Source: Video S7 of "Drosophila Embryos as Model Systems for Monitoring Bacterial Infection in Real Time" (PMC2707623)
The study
The authors inject bacteria, or a purified bacterial protein toxin, into living Drosophila embryos and film the cells by time-lapse confocal microscopy. Most of the work concerns hemocytes, the embryo's macrophage-like cells. The toxin, Mcf1, comes from the insect pathogen Photorhabdus.

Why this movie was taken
To look at Mcf1 in a tissue other than hemocytes. The authors chose dorsal closure, a normal developmental movement in which two epithelial sheets close the dorsal side of the embryo. Left panel: wildtype embryo. Right panel: embryo injected with Mcf1. Both carry sGMCA, which expresses GFP-moesin constitutively and is used to show actin (green). An arrow in the left panel marks a hemocyte beneath the epithelium. The general methods give a 63× objective and four optical slices every 120 s, but the interval and Mcf1 dose for this movie are not stated. No clock or scale bar is visible in the frames supplied.

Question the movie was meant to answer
How do the epithelial fronts, and any visible hemocytes, behave over time in each embryo, and do the two embryos differ?

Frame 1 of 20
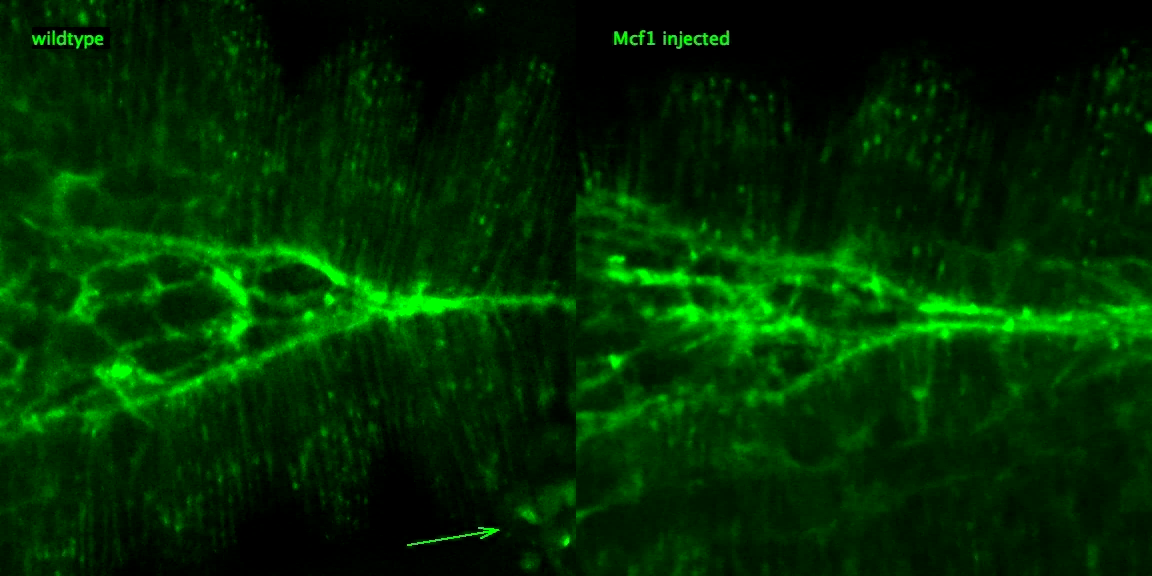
Dorsal closure is under way in both embryos: two lateral epidermal sheets are being drawn over the amnioserosa, the temporary tissue filling the dorsal gap. From other work, closure is driven by contracting amnioserosa cells, an actomyosin cable along each epidermal leading edge, and zippering at the corners of the gap, where filopodia and lamellipodia from opposing cells interlock. GFP-moesin binds F-actin, so it reports these structures together.

In the wildtype embryo, each front carries a nearly continuous actin cable. The cables meet at a bright zippering corner, beyond which the sheets are already joined along a narrow seam. Amnioserosa cells remain as actin-outlined polygons in the gap, and the flanking epidermal cells are stretched in parallel toward the midline. The arrowed hemocyte lies beneath the epidermis, well away from the fronts.

The Mcf1 embryo has also formed a corner and brought its fronts together beyond it, but actin in the gap is tangled and clumped, the fronts are less crisp and the seam looks broader. That could be toxin damage, or a different stage, tilt or focal depth; one frame cannot decide. The test is whether Mcf1 stalls these epithelial movements and, where hemocytes are visible, their motility.

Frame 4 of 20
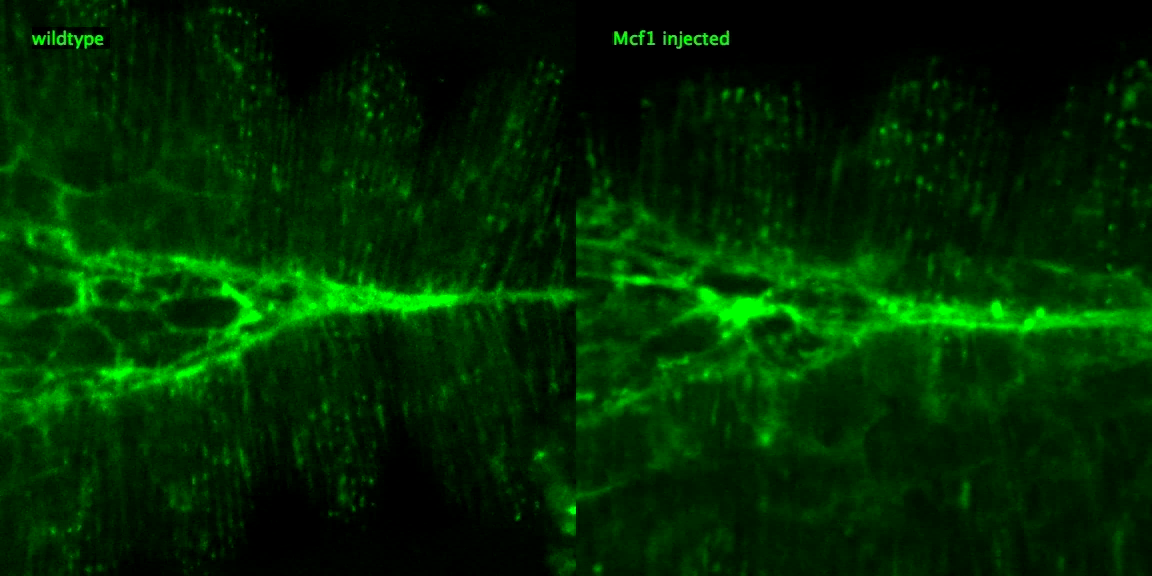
Both embryos are zippering, so Mcf1 has not stalled the epithelium so far. In wildtype, the epidermal fronts draw together and the corner advances into the gap. The amnioserosa cell nearest the corner loses almost all its exposed area, while the cell behind it, bounded by a thick actin bar, narrows into a lens. Contracting amnioserosa probably pulls the fronts close enough for their protrusions to engage. The smooth cable near the corner becomes a ragged actin meshwork, consistent with interdigitating filopodia and lamellipodia, though cells folding under the fronts could add signal.

In the Mcf1 embryo the corner also advances, and the two actin lines beyond it merge into nearly one, so the broad seam noted earlier was at least partly unfinished joining. Tangled actin in the gap gathers into a compact star-shaped knot, perhaps amnioserosa cells contracting together; toxin damage remains possible.

Wildtype hemocytes change shape and arrangement, and most are now at the field's edge, suggesting motility. No Mcf1-embryo hemocyte is clear enough to compare.

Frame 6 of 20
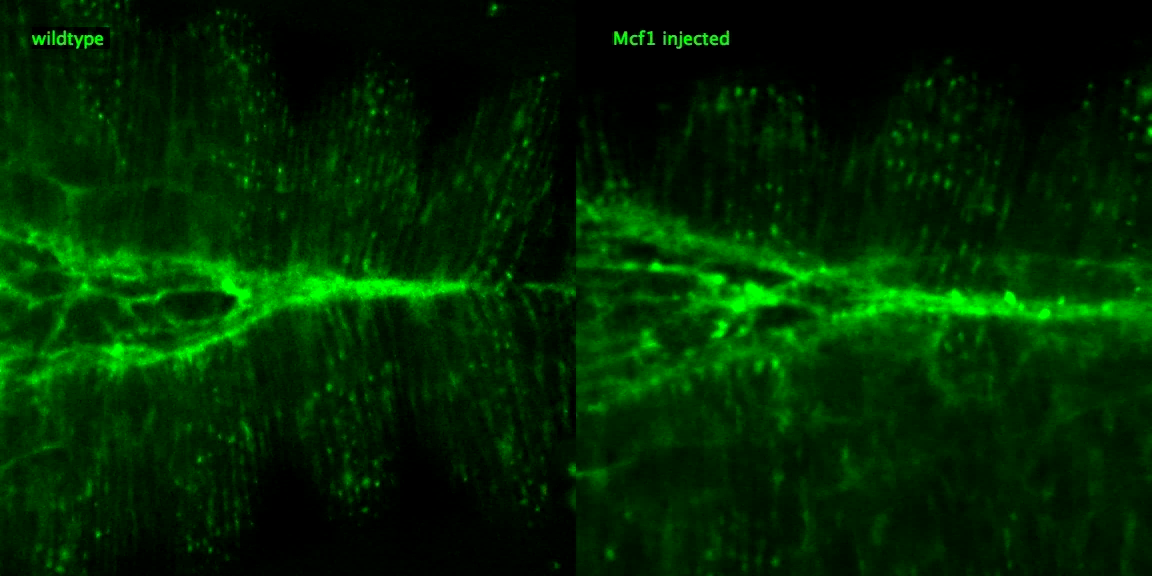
Both embryos keep zippering. In wildtype, the last exposed patch of amnioserosa between the corner and the thick actin bar closes over first, and the fronts then join almost up to the bar. The lens-shaped cell behind the bar narrows only slightly, so progress here comes mainly from the corner, probably through opposing protrusions interlocking. Actin stays strong along the newly joined stretch but fades to a faint, broken line in the oldest part of the seam. Leading-edge cables may be disassembling there as junctions mature, although a focal change could contribute.

In the Mcf1 embryo, the star-shaped knot shrinks and sheds smaller clumps, but a bright core persists as the openings around it shrink. Amnioserosa cells remodelling as they contract would do this, though toxin damage is not excluded. The fronts straighten into a tighter corner, so the toxin has not blocked closure. Its seam stays bright and beaded, perhaps because it is younger.

One rounded wildtype hemocyte appears near the furrow in frame 5, but by now only parts of cells remain at the field's edge. The others have gone through migration or loss of focus; Mcf1-embryo hemocytes remain unidentifiable.

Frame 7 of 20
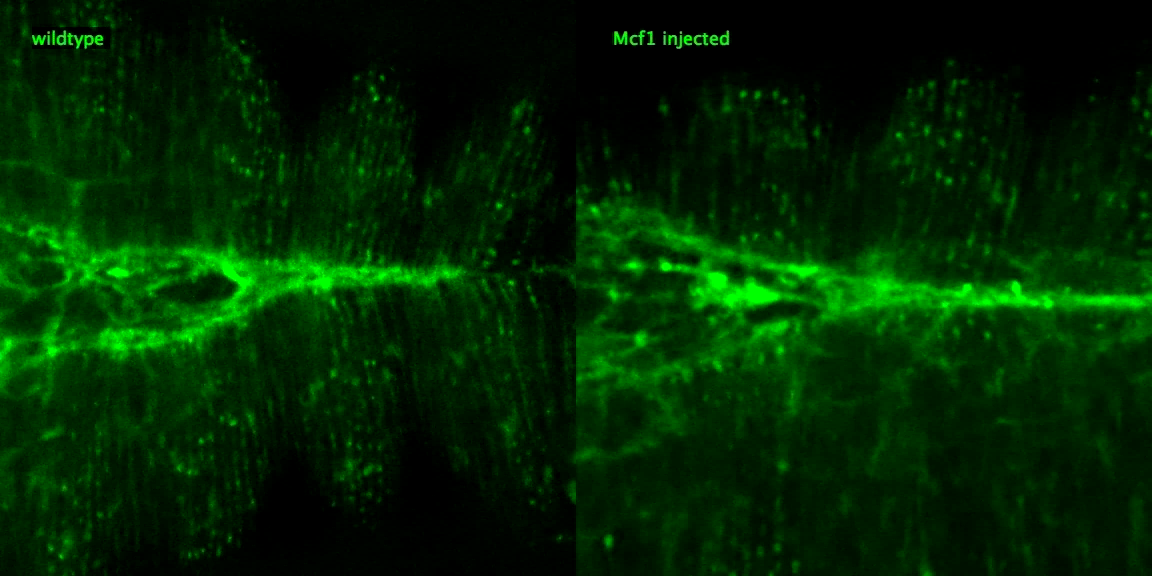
In wildtype, closure continues mainly by convergence of the fronts rather than zippering. The two epidermal edges move closer across the amnioserosa, while the corner and its thick actin bar hold their place along the midline. The lens-shaped amnioserosa cell behind the bar tilts and tapers but loses little exposed area, so the narrowing probably comes from remodelling elsewhere in the tissue, from cable tension, or both. The joined seam looks dimmer and more granular, but the epidermis beside its older part dims in proportion, so focus or tilt explains this better than loss of cable actin.

In the Mcf1 embryo, the lower front moves toward the midline and the opening beside the corner narrows to a slit, so closure still continues. The shrunken knot and its satellite clumps regather into a bright wedge, so this actin persists and rearranges. Crowded, contracting amnioserosa cells could explain this, as could toxin-induced disorder. Only a fragment of one wildtype hemocyte remains at the field's edge, and none can be followed confidently in either embryo.

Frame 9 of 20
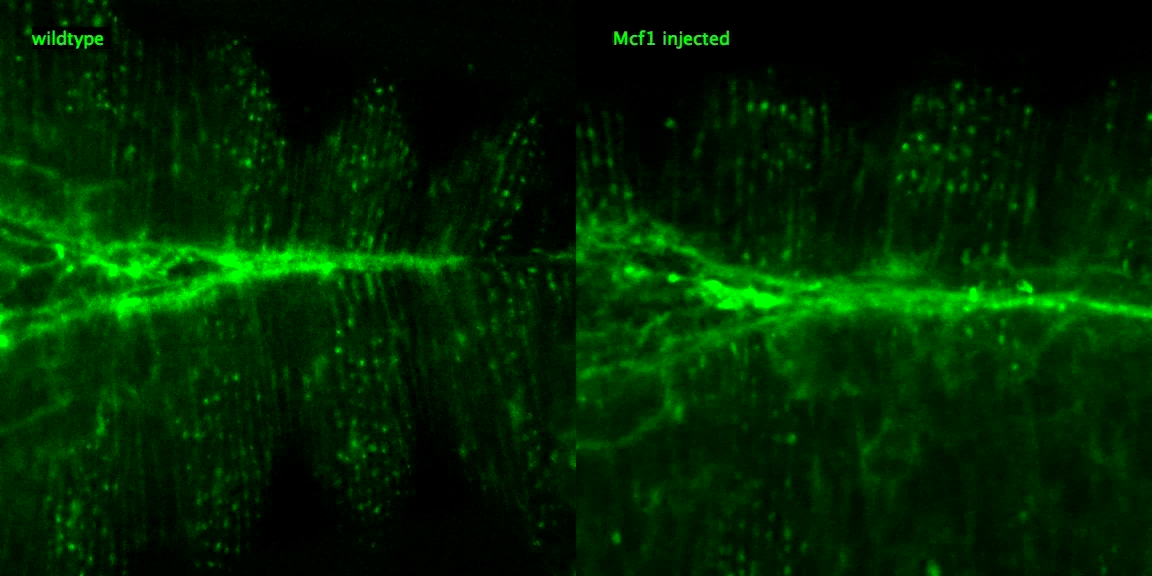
In wildtype, front convergence now squeezes the lens-shaped amnioserosa cell itself: it shrinks to a small slit as the lower epidermal edge rises toward the midline. The corner barely advances, and the thick bar at its tip collapses into a compact actin node. The cell is probably contracting apically while the fronts press in and cover it. Amnioserosa outlines farther along crowd into a dense mesh, as expected when these cells shrink or are tucked beneath the epidermis.

In the Mcf1 embryo, the slit beside the corner closes and the corner advances to the bright actin wedge, so zippering continues despite the toxin. The wedge persists, flattened between the fronts, which favours crowded amnioserosa over a lasting barrier to closure. Just beyond the corner, the new seam contains several near-parallel actin strands, probably edges not yet fully aligned, although deeper tissue could contribute.

Faint branched actin under the Mcf1 epidermis might belong to hemocytes, but no cell can be followed confidently.

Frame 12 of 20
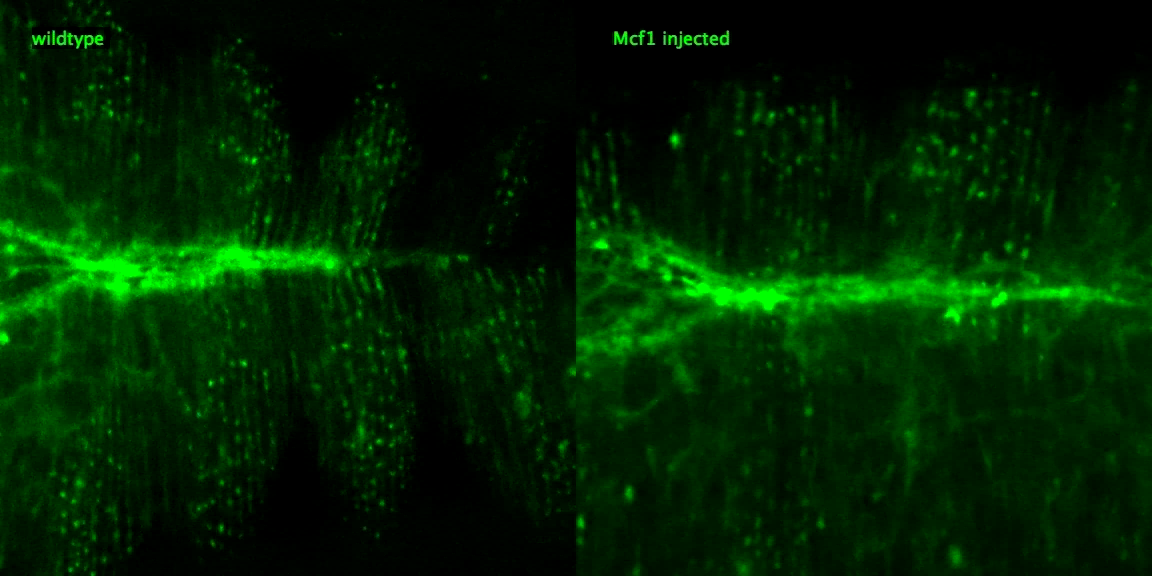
In wildtype, the fronts meet ahead of the old corner and pinch the gap shut in two places. They first converge on the dense amnioserosa mesh, which compacts into a bright actin mass, leaving the last slit enclosed between this new corner and the old one. The slit then thins to a crack and nearly fills in. Amnioserosa contraction probably brought the fronts within reach of each other there, so the corner jumps forward rather than advancing steadily. Behind it, the strongly actin-rich seam shortens early in the interval, leaving a faint line in its oldest part. The seam loses more signal than the epidermis beside it, so cable disassembly fits, though a focal shift also contributes.

In the Mcf1 embryo, the corner also advances as the lower front rises, and the wedge compacts into a node at the corner. Its near-parallel seam strands draw into a tighter band, supporting unfinished alignment, not failed adhesion. The toxin still has not stopped closure, although this seam keeps its actin over a longer stretch.

Compact, actin-bright bodies appear against the joined Mcf1 seam and travel roughly with the tissue. They could be hemocytes or shed amnioserosa cells, so no hemocyte is certain in either embryo.

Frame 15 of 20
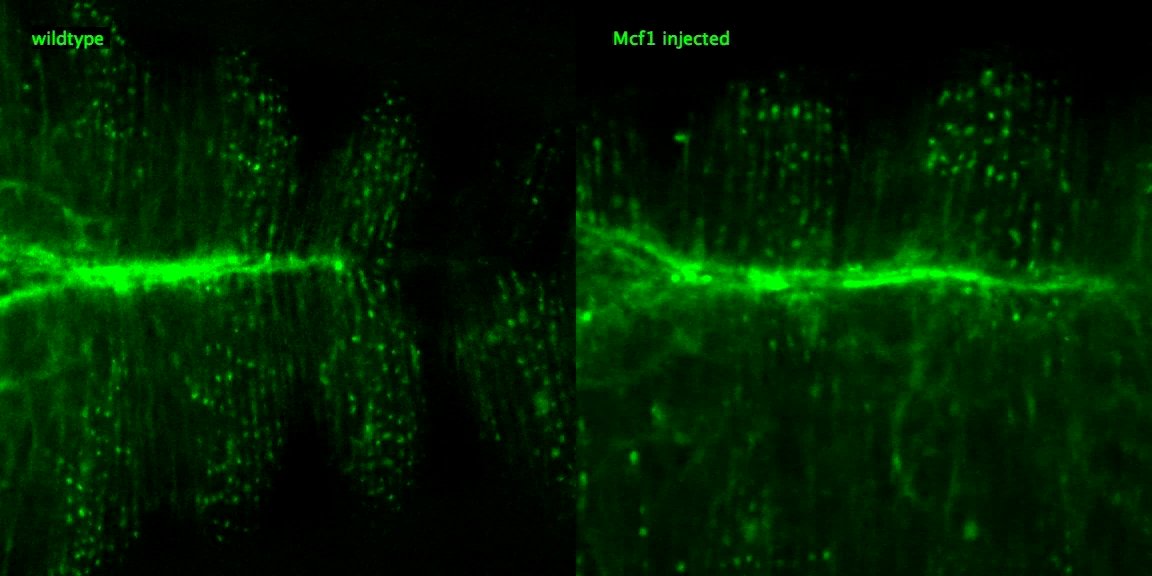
In wildtype, closure shifts from joining to tidying the seam. The remaining fronts close in beyond the corner, the last slit is no longer visible, and the broad, ragged actin over the joined stretch narrows to a thin line in its older part. The opposing epidermal edges are probably aligning and exchanging protrusions for junctions as buried amnioserosa sinks away. Beyond it, the oldest seam almost vanishes, though it also lies in a darkening segmental furrow that may be dropping out of focus.

The Mcf1 embryo follows the same sequence. Its corner advances as the lower front rises, and a fresh actin clump is drawn from the gap into the corner while the earlier node stays behind in the seam. Farther back, loose strands condense into one sharp, bright line, so edge alignment still works despite Mcf1.

Actin puncta become more numerous in segmental patches in both epidermes, probably hair or denticle precursors, which suggests continuing differentiation. In other embryos, actin-based predenticles first form as blobs at stage 14 and sharpen by stage 15 (PMC4890672), the stages at which closure ends. The compact bodies beside the Mcf1 seam disappear; they could be hemocytes or extruded cells.

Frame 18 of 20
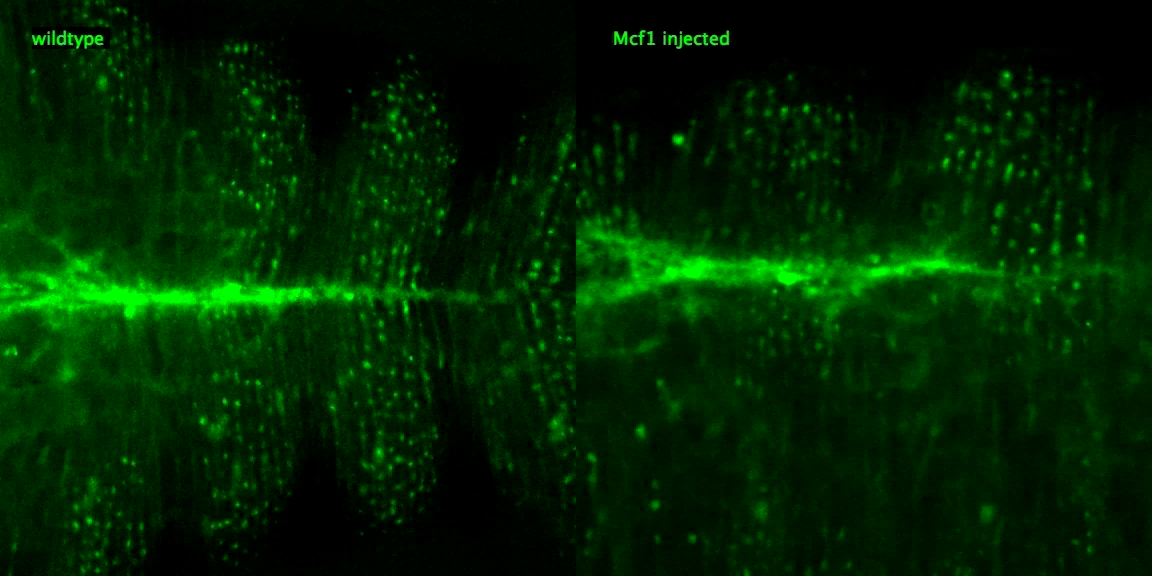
Both embryos are finishing closure at the corner while their seams mature. In wildtype, the two fronts close on each other from both sides, so the wide fork becomes a narrow actin meshwork of nearly parallel strands. Opposing protrusions and crowded amnioserosa probably both contribute to it. The joined stretch thins, and segmental patches of punctate actin face each other across it, so matching segments appear to have met. The oldest seam reappears abruptly with the furrow epidermis around it, so focus caused much of its near-disappearance. It nevertheless returns at about half the strength it had early on beside equally bright epidermis, so actin has probably also been lost there, as cable disassembly would predict.

In the Mcf1 embryo, zippering keeps its earlier pace: the corner passes the node and runs on along the tissue, although the epidermis sliding the other way along the body axis hides much of this. A small gap remains. The sharp seam line shortens and fades at its older end while the epidermis beside it hardly dims, so actin loss is likelier than focus.

A rounded, bright body shows briefly at the wildtype furrow's edge, and branched actin lies closer to the seam; either could be a hemocyte. Hemocyte behaviour still cannot be compared.

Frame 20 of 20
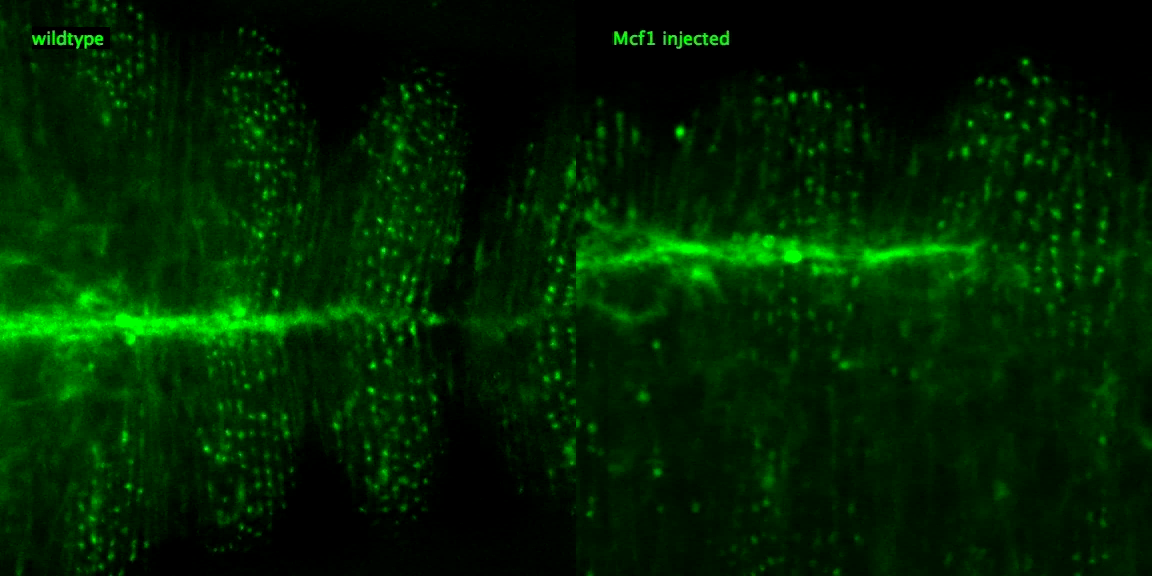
The wildtype epidermis completes closure within this field, while the Mcf1 embryo nears the same endpoint. In wildtype, the last near-parallel strands at the corner merge into one broad actin band with no resolvable gap. The band's fuzzy edges probably combine interlocked protrusions, not yet replaced by mature junctions, with amnioserosa buried beneath.

In the Mcf1 embryo, the corner keeps zippering and the fork narrows, leaving a small opening at the field's edge. Rounded actin bodies stand out in the joined stretch, perhaps trapped amnioserosa remnants. The seam's older end stays faint but loses little more, while denticle- or hair-like puncta remain on the adjoining epidermis.

Mcf1 therefore causes no visible block to epithelial movement here. That could mean epidermis is less sensitive than hemocytes, or that exposure was too low. Closure is also robust: it still completes when myosin function is compromised in either the leading-edge cable or the amnioserosa alone (PMC6027880), so a partial effect of the toxin could go unseen. Branched actin beneath both epidermes shifts, including a curved strand beside the Mcf1 seam, but hemocytes cannot be identified or compared.

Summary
Dorsal closure joins two lateral epidermal sheets over the amnioserosa. From other work, contracting amnioserosa, tension in the leading-edge actomyosin cables and zippering by opposing protrusions drive it. GFP-moesin reports F-actin in all these structures but does not measure force. The frame interval is not stated, so times are frame numbers.

In wildtype, the corner advances through frames 1–6 as exposed amnioserosa cells narrow. The fronts then converge with little corner movement (6–9), crowding the remaining amnioserosa into a dense mesh. By frame 10 they meet on it ahead of the old corner, enclosing a last slit, which is gone by 15. The seam then thins behind the corner, and by 20 no gap is resolvable in the field.

In the Mcf1 embryo, the fronts also converge, and relative to the tissue the corner advances at a fairly steady pace from frame 9 to 20. Clumped actin in the gap compacts at the corner (frames 9–12), and loose seam strands condense into a sharp line by 15. At frame 20 a small opening remains at the field's edge.

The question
The movie answers this partly. The epithelial fronts close in both embryos: compare frames 1, 9, 15 and 20. Mcf1 therefore causes no visible block to closure. The Mcf1 embryo has more tangled actin in its gap and is not quite finished, but differences in starting stage, tilt or focus could explain both, so their rates cannot be ranked. With one embryo per condition and unknown dose, small effects or low exposure cannot be excluded. Closure also completes when myosin is compromised in either the cable or the amnioserosa alone (PMC6027880), so it could mask a partial effect.

The hemocyte comparison is not answered. Wildtype hemocytes are visible in frame 1, change arrangement by 4, and only fragments remain at the field's edge in 6–7. Compact bodies beside the Mcf1 seam (frames 10–14) and a rounded body in the wildtype furrow (16–17) are candidates only. No Mcf1-embryo hemocyte can be identified with confidence, so toxin effects on motility cannot be judged.

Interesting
First, wildtype closure jumps forward: the fronts meet beyond the old corner and enclose a slit (frames 9–12). Local amnioserosa contraction may bring the edges within reach of each other before zippering arrives. I am confident of the sequence, less so of the cause. Laser-cutting the amnioserosa ahead of the corner, with myosin and junction markers, would test it.

Second, both seams lose actin from their older end, but at different times. In wildtype the strong stretch shortens sharply at frames 9–10, and after a focal shift at 18 the old part is still about half as bright as early on, beside similar epidermis. In the Mcf1 embryo the older end fades later, around 12–18, while the epidermis beside it hardly dims. Cable disassembly is a reasonable reading of both; whether Mcf1 delays it or this seam is simply younger is open, and confidence is low. Stage-matched embryos with E-cadherin and full-depth stacks would decide.

Third, segmental puncta of actin grow more numerous in both embryos, and in wildtype face each other across the seam by 18–20. Hair or denticle precursors probably form while segments align; actin-based predenticles appear at stages 14–15 (PMC4890672). Differentiation may therefore continue despite Mcf1. Confidence is moderate; a segment-identity reporter and later cuticle preparations would test both claims.

